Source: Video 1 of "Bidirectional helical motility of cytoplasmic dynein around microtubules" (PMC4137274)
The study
The authors work in vitro, without cells, and ask how cytoplasmic dynein moves in three dimensions along a microtubule. A microtubule is hung as a 'bridge' between two 2 µm polystyrene beads fixed to the coverslip, so that a motor-carried cargo bead has access to all sides of it. A 0.5 µm cargo bead coated with motors is brought to the bridge with an optical trap and then released.

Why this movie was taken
It is the test of the method with a different motor, human kinesin-1, on microtubules grown with GMP-CPP from porcine tubulin. The cargo bead is filmed in bright field; its position gives x and y, and the brightness of its centre reports its height z (brighter or darker according to its height relative to the image plane). A still fluorescence image of the microtubule (HiLyte 647) is overlaid for illustration, as the pale line. Single panel, 100 ms per frame, printed clock 0.0 to 13.3 s. The black scale bar's length is not stated.

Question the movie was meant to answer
How do the position and brightness of a kinesin-1 bead change with time along the microtubule?

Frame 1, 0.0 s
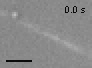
Human kinesin-1 motors on a 0.5 µm cargo bead are about to be tested on one microtubule, suspended between two larger anchor beads so that no coverslip blocks any side of it. Kinesin-1 is a dimer whose two heads alternate, each step burning one ATP and covering 8 nm from one tubulin dimer to the next toward the plus end. In other assays it stays largely on one protofilament. GMP-CPP microtubules mostly have 14 protofilaments, which wind around the axis in a slow left-handed supertwist; gliding on kinesin-1 they turn once in about 8.4 µm (PMC4569553). A faithful tracker should therefore carry its cargo gradually around the microtubule as it advances, whereas a motor that often sidesteps would follow a different or irregular path. The bead's sideways position and central brightness together report that rotation.

At the start the cargo bead sits near one end of the clearly visible stretch of microtubule, with most of the track ahead of it. Its centre lies about 0.3 µm to one side of the filament's line, slightly more than its own radius, so the motors hold it out on the microtubule's flank if the overlay, a separate still image, is well aligned. The centre is bright. In the authors' dynein recordings with stated handedness, bright goes with the underside of the track, so the cargo probably starts low. One frame cannot show whether the motors are already stepping, or the track's polarity.

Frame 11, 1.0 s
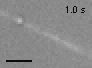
The kinesin-1 motors are walking, carrying their cargo along the suspended microtubule toward the long stretch ahead. Because human kinesin-1 is plus-end directed, this motion indicates that the plus end lies in that direction. The advance shows no sustained reversal, as expected for motors whose two heads alternate so that one usually stays bound.

The bead also moves across the track, from one flank to nearly over the filament's line. This would fit the start of a rotation, with the motors following a twisted protofilament. However, roughly half the sideways shift comes in the first 0.2 s, before the bead has travelled far, so thermal rocking on the motor linkages or sway of the bridge probably contributes. The bead's centre stays bright with no clear trend, so height gives no independent support for rotation. A twisting path should bring a repeated sideways swing with matching brightness changes as the bead goes on.

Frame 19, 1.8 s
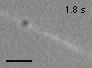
The kinesin-1 motors keep walking toward the presumed plus end, and their cargo now changes height. The bead's centre stays bright to about 1.3 s, weakens at 1.4 s and is dark from 1.5 s, so the bead has shifted in z. In the authors' dynein recordings with stated handedness, bright goes with the underside of the track and dark with the upper side, so the cargo has probably risen.

The bead stays within some tens of nanometres of the filament's line in every frame. To pass from below the track to above it, a bead this size would have to swing about 0.3 µm out around one flank, and no frame catches it there. Either it swung round between two frames, perhaps as one motor let go and another bound, or the whole bridge shifted in height; the movie cannot tell which. A 14-protofilament supertwist takes several micrometres per turn, so smooth protofilament tracking alone cannot explain a switch in 0.1–0.2 s. Brightness may also respond steeply near the image plane, exaggerating a small shift. The dark centre fades at 1.7 s and deepens again by 1.8 s, consistent with thermal rocking on top of stepping.

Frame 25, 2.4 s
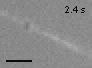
The kinesin-1 motors keep walking their cargo toward the presumed plus end, advancing about 0.2 µm, a little under half a bead width, while the bead stays close to the filament's line. Its centre is mostly dark until 2.3 s, so it stays near the height reached at 1.5 s. It fades briefly at 2.1 s and almost blends into the background at 2.4 s.

In both frames the bead also leans toward the right as seen along its direction of travel, but by only about 40 nm, little more than its usual sideways wobble. A bead circling the track at about 0.3 µm from the axis would hardly change height over so small a sideways move. The fading therefore does not show rotation. More likely the bead briefly changed height on flexible motor linkages, or the suspended microtubule itself moved up or down.

The 2.1 s fading reverses within 0.1 s, too fast for supertwist tracking. Whether the 2.4 s change lasts depends on whether the bead stays faint.

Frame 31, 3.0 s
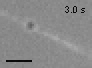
The kinesin-1 motors keep stepping toward the presumed plus end, and the cargo returns to the height it held before 2.4 s. The bead's centre is clearly dark again by 2.5 s and stays dark to 3.0 s. The 2.4 s fading was therefore a brief excursion, not the start of lasting rotation, and it probably came from thermal rocking on flexible motor linkages or sway of the bridge.

Sideways, the bead drifts from about 40 nm right of the filament's line to about 65 nm left of it. That is small beside the roughly 0.3 µm at which the bead can ride out to the side, so it stays close to directly over the track, on the dark side in height.

Net advance is small, about 0.2 µm or less than half a bead width, and most of it comes after 2.7 s. Rocking of the bead could hide steady stepping by the motors, so a true pause cannot be claimed. Slow supertwist tracking is neither shown nor excluded, because so short a run should turn the bead only slightly.

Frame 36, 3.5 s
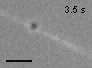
The kinesin-1 motors keep walking their cargo toward the presumed plus end, without a visible reversal. Taking the 0.5 µm bead as a rough ruler, the bead advances about half its width in 0.5 s. That is roughly 0.5 µm/s, or some 60 of the 8 nm steps per second, plausible for kinesin-1 with ample ATP.

The bead first settles over the filament's line at 3.1 s, then moves about 0.14 µm toward the left flank, mostly between 3.2 and 3.3 s, and stays there to 3.5 s. This is larger and longer-lasting than the earlier sideways wobbles, but the quick onset still suggests swinging on the motor linkages rather than supertwist tracking alone.

The bead's centre stays dark, slightly darker if anything, as it shifts left. At this offset an arc around the track would lower or raise the bead only a little, so the steady darkness does not argue against one. The still overlay may also be slightly offset, so the bead's angle around the track remains uncertain.

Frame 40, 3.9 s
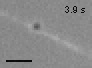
The kinesin-1 motors keep walking their cargo toward the presumed plus end at about the earlier pace. The bead advances a little under half its width in 0.4 s, again near 0.5 µm/s, with no visible reversal.

The cargo stays on the left flank and drifts slightly farther out, mostly by 3.8 s, then eases back a little at 3.9 s. It has now held that side for about 0.6 s, so this is less like the earlier brief wobbles. The drift is only some tens of nanometres, which is about what a slow supertwist could give over so short a run, but thermal rocking could also produce it.

The bead's centre stays dark with only flicker, so the bead shows no clear height change and probably remains on the same side of the image plane. If dark means above the track, as the authors' recordings of known handedness suggest, a leftward drift is the start of a left-handed path; so small a drift is not yet evidence for one.

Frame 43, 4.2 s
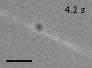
The kinesin-1 motors keep walking toward the presumed plus end. Their cargo advances about a third of its own width in 0.3 s, again near 0.5 µm/s, with most of the gain after 4.0 s. One slow 0.1 s interval is no evidence of a pause, because rocking of the bead on its linkages can hide motor steps.

The cargo also stays on the left flank and ends slightly farther out, though the change is little more than its frame-to-frame wobble. Its centre now lies roughly one bead radius, about 0.24 µm, from the filament's line. It rode about 0.3 µm out at the start, so this is not its limit: on an arc of that radius it has come roughly 50° round from over the track and is not yet directly beside it.

The bead's centre stays dark, so it shows no clear height change. If the motors are carrying it on around the track, it should move out further and its brightness should change; a bead merely held at this side would keep both.

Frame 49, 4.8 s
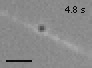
The kinesin-1 motors keep walking toward the presumed plus end, but their cargo swings out and back on the left flank instead of circling past the microtubule. The bead moves outward by roughly a fifth of its width, mostly at 4.4 s, while its centre fades. It then eases back to nearly its 4.2 s distance from the line, and its centre darkens again by 4.8 s.

This couples sideways position to height: far out to the side, the bead comes nearer the height where its contrast fades, as on an arc around the track. Darkening on return means it probably came back the way it went; passing to the other side should instead have turned it bright. The outward phase is too abrupt for supertwist tracking, so motor linkages probably let the bead rock. The slower return could be rocking or a changing set of attached motors.

Net advance is about half a bead width in 0.6 s, near 0.4 µm/s.

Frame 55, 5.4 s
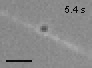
The kinesin-1 motors keep stepping toward the presumed plus end, and their cargo stays on the left flank rather than swinging back over the track. The bead advances about a third of its width in 0.6 s, near 0.3 µm/s and a little slower than before. It gains most from 4.9 to 5.1 s and little until 5.3 s, but rocking on the linkages can hide steps, so this is no proof of a pause.

The bead also edges outward by about a tenth of its width up to 5.1 s, holds there, then eases back slightly by 5.4 s. Tens of nanometres is what a supertwist could give over this run, but also what rocking gives.

The centre remains dark with no sustained change, so the bead has probably stayed on the same side of the image plane. A bead rounding the flank should gain more in height than sideways, so passage around the microtubule is not yet supported.

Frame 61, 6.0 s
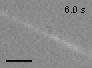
The kinesin-1 motors keep walking toward the presumed plus end, and their cargo now appears to be moving around the left flank to the microtubule's side. The bead advances about half its width by 5.9 s, about 0.5 µm/s, while shifting outward by roughly a tenth of its width to about 0.33 µm from the filament's line, as far out as it has ridden for any length of time. Its centre stays dark until about 5.6 s, weakens slightly at 5.7 s, then fades strongly from 5.8 s and nearly merges with the background at 6.0 s.

A bead on an arc should do this as it reaches the height where its contrast cancels, so passage around the track now has its first good support here. The fading is progressive, unlike the one-frame changes before, but still fast for supertwist tracking alone. Linkage rocking or a change of attached motors probably adds to it.

A faint trace remains near the expected place at 6.0 s, so detachment is unlikely but not excluded. A bright centre next would indicate passage; renewed darkening, another swing back.

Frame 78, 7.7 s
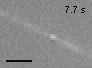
The kinesin-1 motors have carried their cargo around the microtubule's left flank to the other side in height. The bead stays faintly dark out to the left until about 6.6 s, a short hesitation, then almost vanishes at 6.8 s. By 7.1 s its centre is bright and moving in, and it brightens further as it settles near the filament's line by 7.7 s. Its reappearance on the track rules out detachment at 6.0 s.

The order dark over the line, dark to the left, faded, then bright over the line amounts to about half a turn since 1.5 s, over roughly 2.5 µm of advance. That is compatible with the slow supertwist of a 14-protofilament microtubule, although the quick final crossing suggests that linkage rocking adds to slow rotation. In the authors' dynein recordings, bright beads cross from left to right when the path is left-handed and from right to left when it is right-handed. Passing left from dark to bright here matches their left-handed sense, with dark above the track and bright below, as a 14-protofilament lattice predicts.

Net advance is about one bead width in 1.7 s, near 0.3 µm/s. This is probably an underestimate, because the bright bead's image appears about 0.1 µm farther back along the track than the dark one's; stepping did look slow, near 0.2 µm/s, while the bead was steadily bright from 7.2 to 7.7 s.

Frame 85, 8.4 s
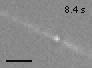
The kinesin-1 motors keep walking toward the presumed plus end, with the cargo held on the side of the microtubule it reached after passing the left flank. The bead's centre stays bright throughout and is brightest at 8.4 s, which supports a lasting change of side rather than another brief swing.

The bead starts near the filament's line, leans slightly back toward the left flank from 8.0 to 8.3 s, and returns to the line by 8.4 s. Its centre is weaker at 8.0 s and strongest after the return, as expected for a bead moving away from and back to its extreme height on an arc. The lean is small and probably reflects rocking on the motor linkages, so there is no clear further rotation yet. Continued turning in the same sense should carry the still-bright bead toward the right flank.

Net advance is about two-thirds of a bead width in 0.7 s, near 0.5 µm/s. The passage around the track has therefore not visibly impaired stepping.

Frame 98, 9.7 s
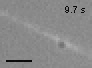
The kinesin-1 motors stall briefly and then walk on, and their cargo continues around the microtubule in the same sense, past the bright-side extreme and onto the right flank, as the last note predicted. From 8.5 to 8.9 s the steadily bright bead gains only about 0.02 µm while rolling some 0.1 µm to the right across the filament's line. From 8.9 to 9.2 s it moves again at about 0.5 µm/s. The bead is clearly visible throughout, so the forward halt is real, though the frames do not say whether the motors stopped or the cargo rocked back as they stepped. An obstacle or a lagging motor in the team are possible causes.

The bead's centre is bright near the line until about 9.2 s, nearly vanishes at 9.3–9.6 s, then is dark at 9.7 s, about one bead radius to the right. Swinging back over the left flank would have returned it to the other side, so continued rotation is the better reading. Bright from left to right, then dark on the right, is again the left-handed sense.

Dark over the line, left, bright, then right and dark makes roughly three-quarters of a turn since 1.5 s, over about 3.4 µm. That is somewhat tighter than expected for a 14-protofilament supertwist, but angle and distance are rough. The rapid crossing suggests rocking on the linkages adds to slow tracking. Net advance is just over one bead width, near 0.4 µm/s; part of the fast-looking gain after 9.2 s comes with the change from bright to dark image.

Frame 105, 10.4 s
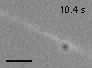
The kinesin-1 motors keep walking toward the presumed plus end, with their cargo on the right flank and probably settling onto the dark side in height. The darkness at 9.7 s was not yet stable: the bead nearly vanishes at 9.8–9.9 s, darkens at 10.0 s, weakens at 10.2–10.3 s, then is darkest at 10.4 s. Such quick reversals point to thermal rocking on the motor linkages near the height where contrast cancels. The return to dark without a bright phase supports the passage around the track.

The bead stays about one radius from the filament's line, slightly farther out by 10.4 s, so it has not closed a full turn. Because it has looked dark well out on both flanks, a sideways offset of the overlay cannot explain both; contrast probably cancels a little toward the bright side of the filament's own height.

Net advance is just over half a bead width, near 0.4 µm/s. Further rotation should bring the dark bead back over the line.

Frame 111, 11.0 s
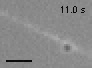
The kinesin-1 motors keep walking toward the presumed plus end, with their cargo still rocking on the right flank instead of turning back over the microtubule. From 10.5 to 10.7 s the bead sits slightly farther out and its dark centre weakens. At 10.8 s it darkens, and it edges in by some tens of nanometres to 11.0 s. The pairing of outward with fading and inward with darkening is what an arc around the track predicts, but this swing is small and reverses quickly, so it probably reflects thermal rocking on the motor linkages.

The bead ends only some 40 nm nearer the line than at 10.4 s, still a little under one radius away. The predicted return over the line has therefore barely begun, if at all, and a full turn is not closed. The absence of a bright phase still favours a lasting change of height.

Net advance is a little over a third of a bead width in 0.6 s, near 0.3 µm/s. So short a run should add little supertwist rotation.

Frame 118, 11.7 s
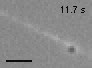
The kinesin-1 motors walk steadily toward the presumed plus end, while their cargo keeps nearly the same place on the microtubule's right flank. The bead advances about two-thirds of its width in 0.7 s, near 0.5 µm/s, with some gain in every interval and no reversal. The slower rate before 11.0 s was therefore not a lasting change in the motors.

The cargo still lies about one radius from the filament's line. It wobbles out at 11.2 s and 11.6 s and ends marginally closer, but by no more than that wobble. Its centre stays dark, with none of the fading seen around 10 s, so it is probably now settled on the dark side in height. A 14-protofilament supertwist would turn it only some 20° over this run, and near the flank much of that would be height rather than sideways movement. Continued rotation thus remains possible, but the return over the line is unseen, with little visible track left.

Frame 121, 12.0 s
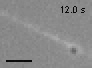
The kinesin-1 motors keep walking toward the presumed plus end, with their cargo still riding along the microtubule's right flank. The bead advances about a third of its width in 0.3 s, near 0.5–0.6 µm/s, mostly after 11.8 s. Its path runs almost parallel to the filament, so it stays about one radius from the line and shows no return over the track.

The bead's centre stays dark, darkest around 11.8 s and slightly weaker by 12.0 s. That change is no larger than earlier flicker, so it probably reflects small rocking in height on the motor linkages rather than rotation. A 14-protofilament supertwist would turn the bead only about 10° over so short an advance, which this sideways position and brightness could not reveal. The steady interval therefore fits protofilament tracking without testing it further, and a full turn remains unclosed.

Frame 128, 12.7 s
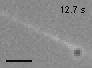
The kinesin-1 motors keep walking toward the presumed plus end, with their cargo still on the microtubule's right flank and flickering in height. The bead's centre is weaker until 12.3 s and clearly darker inside a pale ring at 12.4 s. It weakens again at 12.5–12.6 s, nearly to its earlier level, and is dark once more at 12.7 s. Continued rotation in the same sense should deepen the dark centre, because near the flank a small turn changes height more than sideways position. But a change that comes and goes within 0.3 s is not yet lasting, so rocking on the motor linkages is the simpler reading.

Sideways, the bead wobbles slightly outward by 12.4 s and returns, ending about as far from the filament's line as before. The return over the track therefore remains unseen.

Net advance is a little over half a bead width in 0.7 s, near 0.4 µm/s, bringing the cargo close to the end of the clearly visible filament without detaching.

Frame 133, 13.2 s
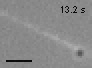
The kinesin-1 motors keep walking toward the presumed plus end, and their cargo may be just starting to turn back from the right flank toward the microtubule's line. The bead wobbles slightly outward at 12.8 s, then edges inward to 13.2 s, ending only some tens of nanometres closer than at 12.7 s. Its centre stays dark and looks slightly darker from 13.0 s.

Inward with darkening is what continued rotation in the same sense predicts, and the slow rate suits supertwist tracking better than the earlier abrupt swings did. The net change is still barely larger than the cargo's usual wobble, so thermal rocking on the motor linkages could also produce it.

Net advance is a little under half a bead width in 0.5 s, near 0.4–0.5 µm/s, without reversal or detachment. The cargo is now at the end of the clearly visible filament, still well to the right of its line, so the full turn remains unclosed.

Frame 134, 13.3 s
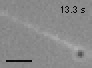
The kinesin-1 motors are still attached and stepping at the end of the record. Their cargo advances by roughly a tenth of its width in 0.1 s, near 0.5 µm/s, but also shifts slightly outward on the right flank. That sideways move undoes the small inward drift I read at 13.2 s as a possible return toward the filament's line, so the drift was more likely thermal rocking on the motor linkages. The bead's centre stays dark, with no clear height change.

The full turn therefore remains unclosed. The cargo passed from dark over the line, to the left flank, to bright, then to dark on the right: a little over three-quarters of a turn over some 5 µm since 1.5 s, or roughly 6 µm per turn. That average is closer to a 14-protofilament supertwist, about 6–8 µm (PMC7876049; 8.4 µm for GMP-CPP microtubules on kinesin-1, PMC4569553), than my tighter 9.7 s estimate. It fits motors largely tracking protofilaments with rocking superimposed. The sense matches the authors' left-handed dynein recording and is opposite to their right-handed ones, so the path is probably left-handed, as that lattice predicts.

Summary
Kinesin-1 motors on the cargo bead step toward the microtubule's presumed plus end, and the suspended track lets them carry the bead around it. From 0.0 to 13.3 s they advance about 6 µm (scale bar taken as 2 µm, which agrees with bead size). That averages about 0.4–0.5 µm/s, with no sustained reversal or detachment.

The bead starts bright about 0.3 µm out on the left flank, moves nearly over the line by 1.0 s, and switches abruptly to dark at 1.4–1.5 s. It then goes to the left flank while still dark (3.2–5.6 s), fades there (5.8–6.8 s), and reappears bright near the line (7.1–9.2 s). It nearly vanishes again at 9.3–9.6 s and rides mostly dark on the right flank from about 10 s to the end.

Since 1.5 s this is a little over three-quarters of a turn in one sense, over about 5 µm. It fits motors largely following the slow supertwist of a 14-protofilament GMP-CPP microtubule (about 8.4 µm per turn on kinesin-1 in a gliding assay, PMC4569553). Fast swings, probably thermal rocking on the motor linkages, are superimposed.

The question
The movie answers it partly. The kinesin-1 bead advances almost steadily while its sideways position and brightness change in a linked order: dark and left (3.5 s), faded and left (6.0 s), bright near the line (7.7–8.4 s), then dark and right (11.0–13.3 s). That order supports slow rotation around the microtubule rather than wandering on one face.

The rotation is probably left-handed. While bright, this bead moves from left to right across the track, as in the authors' left-handed dynein recording; in their right-handed ones, bright beads move from right to left. Bright therefore most likely means below the track and dark above, provided the movies share the same optics.

A full turn after 1.5 s is not closed, and no repeat is seen, so the pitch, roughly 6 µm, is only rough. The abrupt switch at 1.4–1.5 s is not smooth tracking. If it was a real half turn in the same sense, the whole run would hold about one and a half turns, near 4 µm each.

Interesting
1. The cargo stays attached for about 6 µm, whereas single kinesin-1 motors run about 1 µm on average (PMC4453223). Several motors probably share the bead (moderately sure). Diluting the motors to single-motor levels should shorten runs.

2. The bead turns unevenly, staying long on each flank but changing brightness within tenths of a second (1.4, 2.4, 9.8–10.3 s). At 1.4 and 2.4 s it hardly leaves the filament's line, so these may be height changes of the bead or bridge rather than turns. Binding and release of individual motors could shift its balance point, or flexible linkages could let it rock. I am sure of the fast changes but not their cause. Faster three-dimensional tracking at different motor densities and linker lengths, with a no-ATP (AMP-PNP) control for rocking, could separate these.

3. Forward progress nearly stops from 8.5 to 8.9 s, about 0.02 µm in 0.4 s, while the bead is bright and easily located and rolls across the line; it then resumes near 0.5 µm/s. It also looks slow at 7.2–7.7 s, but apparent speed around the brightness changes is unreliable. Interference between motors, an obstacle or a lattice defect could cause the stall, and so could the bead rocking back as the motors stepped (low confidence in any one cause). Repeated runs on the same microtubule would show whether stalls recur at the same places; changing motor number would test interference.

